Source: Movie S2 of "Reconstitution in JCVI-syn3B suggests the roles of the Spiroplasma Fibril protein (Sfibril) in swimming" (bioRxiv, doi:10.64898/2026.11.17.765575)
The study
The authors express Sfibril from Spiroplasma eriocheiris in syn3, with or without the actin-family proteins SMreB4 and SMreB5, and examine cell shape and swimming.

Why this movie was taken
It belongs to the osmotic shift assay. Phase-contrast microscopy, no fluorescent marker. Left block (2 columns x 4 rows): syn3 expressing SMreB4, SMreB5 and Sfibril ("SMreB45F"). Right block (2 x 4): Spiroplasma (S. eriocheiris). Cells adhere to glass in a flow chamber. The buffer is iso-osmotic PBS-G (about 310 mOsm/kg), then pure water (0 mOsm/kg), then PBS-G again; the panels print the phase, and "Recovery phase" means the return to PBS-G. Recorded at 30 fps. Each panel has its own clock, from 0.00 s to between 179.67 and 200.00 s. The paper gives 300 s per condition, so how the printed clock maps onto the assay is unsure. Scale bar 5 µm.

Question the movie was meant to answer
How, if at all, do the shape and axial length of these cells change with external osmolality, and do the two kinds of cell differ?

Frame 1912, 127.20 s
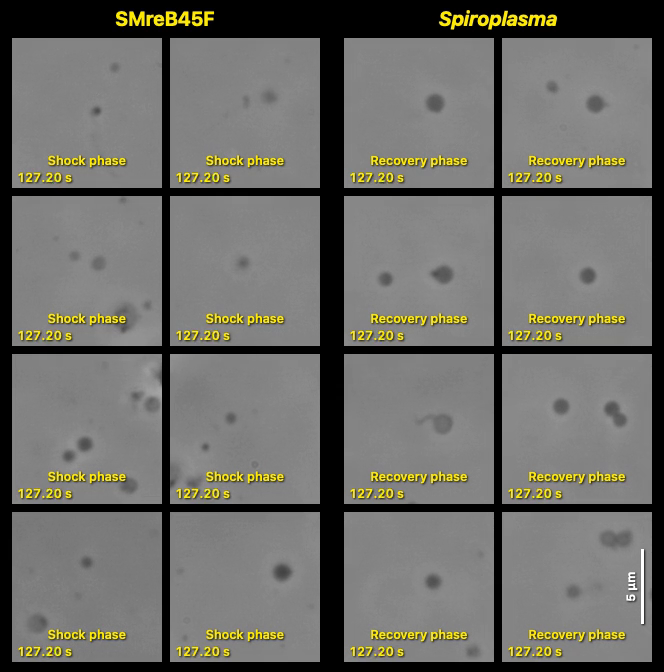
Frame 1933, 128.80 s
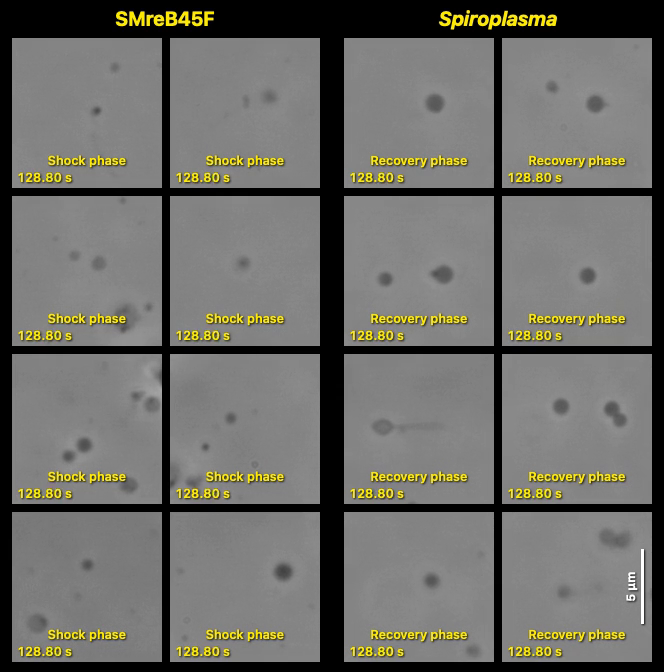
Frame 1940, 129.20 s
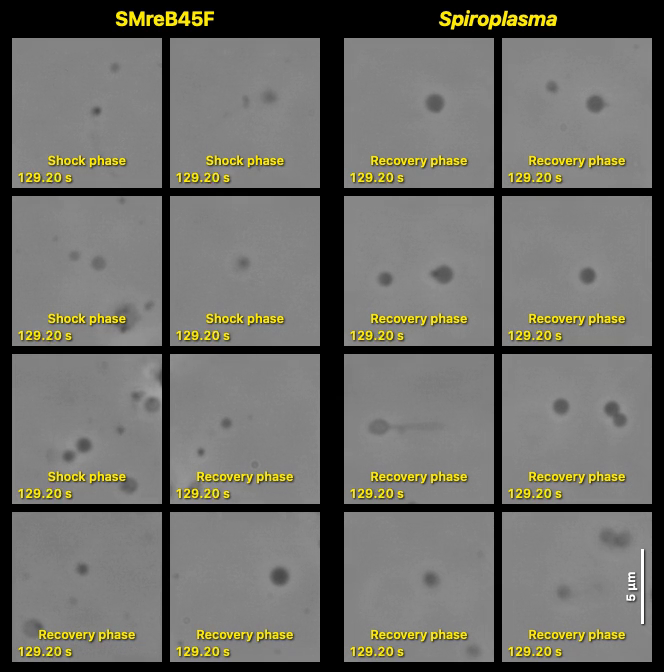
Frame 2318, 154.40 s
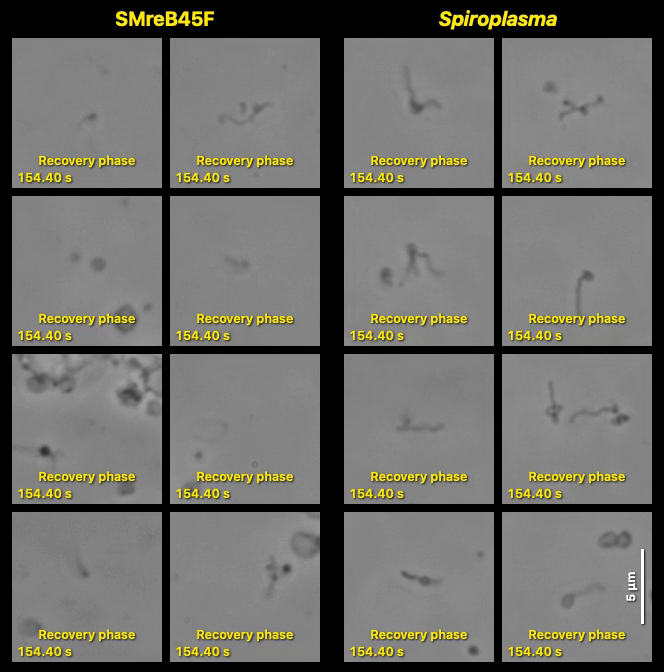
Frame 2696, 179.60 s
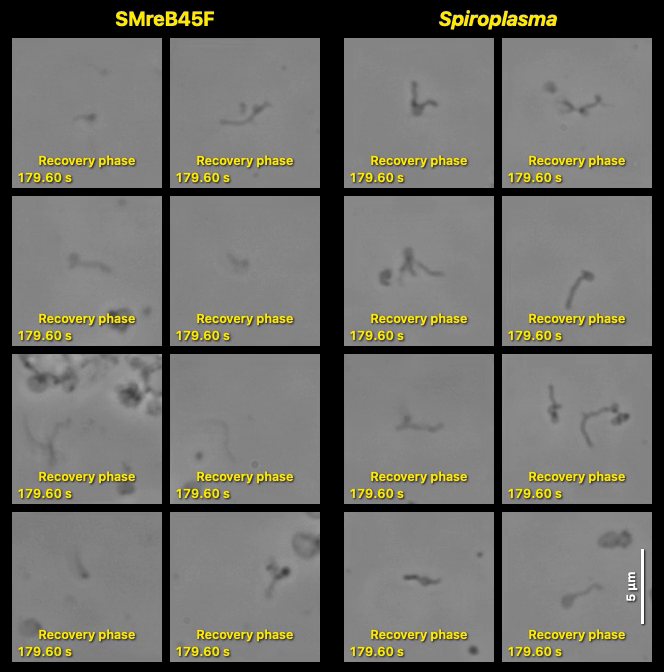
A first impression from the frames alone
Within one recording, the largest spheres re-extend last, so part of the recovery delay may depend on cell size. Seen: final clocks and relabelling times suggest these panels come from shared recordings. In the first group the two small spheres have become a thread and a tailed body by 143.20 s. The ~1.1 µm bottom-right sphere only begins to show knobs then, and is knobbly at 148.80 s. In the second group the small second-row right sphere is elongated by 148.80 s, while the ~1.2 µm third-row left sphere opens into arms only between 154.40 and 158.80 s. Inference: solution exchange alone should not separate cells in the same field. A larger sphere has less area per volume, and after swelling without membrane stretch it may have to lose a larger fraction of its water before surplus membrane can form thin tubes. This qualifies my earlier view that stagger reports only solution exchange.

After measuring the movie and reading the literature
Big spheres finish late; late start unproven
When salty buffer returns, larger swollen spheres tend to take longer to turn back into threads than smaller ones in the same recording, but when they start to sprout does not clearly follow their size.

The reader proposed that, within one recording, the largest spheres re-extend last, because they must lose more water before membrane is freed for tubes. The direct test, a tracer for solution exchange beside each cell, is not available, and I could not place the crops within their fields. Causes therefore stay untested.

The grouping of panels is sound. Shock-clip brightness fluctuates together in R3R, R4L and R4R (0.54-0.82), in R2R and R3L (0.80), and in R1L and R1R (0.94), a group the reader did not use. The quoted sizes are right.

The start does not clearly follow size. Of five size-separated pairs in three recordings, the bigger sphere starts later in two (by 0.8 and 4.8 s), one is a tie, and the smaller starts later in two. A within-recording permutation gives p = 0.33 with eight cells, so a weak effect is neither shown nor excluded. The 4.8 s gap depends on the criterion: a looser shape measure puts R3L level with its small partner, and the eye finds a nub about 1-2 s later. R4R's tail is out by frame 2119, earlier than the reader reported. In one Spiroplasma recording, spheres of 0.85, 1.12 and 1.18 µm start together.

The finish fits the reader better. By the darkness left in the original outline, conversion takes longer in the bigger cell in 5 of 5 SMreB45F pairs, about 4 against 11 s in the first group. By inscribed diameter it is 3 of 5; the two contrary pairs involve spheres near the resolution limit. Spiroplasma gives 3 of 4 or 4 of 4. The p values, 0.028 to 0.15, are uncorrected, and a fourth recording has a 0.88 µm sphere that converts in under 2 s.

Slower deflation of larger vesicles is an established model result, and water loss limited by membrane area would give this trend. That link is my inference: well-fitted shrink rates span 0.048-0.070 µm/s and poorer fits span 0.013-0.091. Differences between recordings are larger than those within, but mostly because of one late cell.

The R3L sphere replaces two smaller spheres across a clip join, so fusion or another cell is possible.

The paper plots pooled length recovery, without sphere size or onset; its Fig. S3 was not available. I conclude that larger spheres probably convert more slowly, that a delayed start is unproven, and that this is an ordinary kind of effect in a small sample.

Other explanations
1. Size delays the first tail (the reader's inference). For: A and B have the predicted sign at 8 SD. Against: C reversed, Spiroplasma S2 equal, p = 0.33. Geometry does not require it: an unstretched sphere gains surplus area from the first water loss (inference). Eight cells cannot exclude 1-2 s. About 0.25.
2. Local exchange differs within a field (debris, height, adhesion). For: R3L lies beside a large aggregate that moves between about f2089 and f2179. Against: starts in A agree within 1.2 s. Untested; about 0.15 as the main cause of B's gap.
3. History or identity. R3L's sphere replaces two spheres (0.83 and 0.62 µm) across the clip join at f1963, so it may be fused cells or another cell. Filament content is unknown. Untested; about 0.3 as a contributor.
4. Detection. A short tail hides in the halo of a large sphere, and R3L's score moves from f2161 to f2245 with the criterion. It can also make small spheres seem to finish fast, because their bodies are near the resolution limit. About 0.6 as a contributor.

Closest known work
Nearest: PMC6976812 (opened), a model of constant-area vesicles after osmotic upshift in which a larger radius slows relaxation, equivalently to lower permeability. Same: size-dependent deflation. Differs: 100 nm vesicles, no tubes or cytoskeleton. Left as new: only that the trend is visible in a few live Spiroplasma-filament cells turning from sphere to thread. PMC5854468 (opened): round B. subtilis regrows rods from small bulges and MreB tubulates liposomes; local outgrowth is shared, but cells are walled, slow, and no size-lag test was seen in the passages read. PMC9710875 (opened, osmotic terms, no match) and PMC9663586 (opened, same): Spiroplasma shape and kinking in other hosts. PMC12550850 and PMC10859933 (abstract openings only): osmotic remodelling of giant vesicles.

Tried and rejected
Registering crops for distances: peaks at small edge overlaps or inconsistent offsets. Recovery-clip brightness: 0.3-0.4 between unrelated panels, so the shock clip was used. First onset detector flagged R2R at f1969 because of refocus; rerun with a later baseline. Axial ratio is late on large spheres. The touching pair in R3r was not separated. Small neighbours without a clear tail (R3R 0.45 µm, R1r 0.7 µm, R2L 0.63 µm) are not counted, since they may never have been elongated cells.

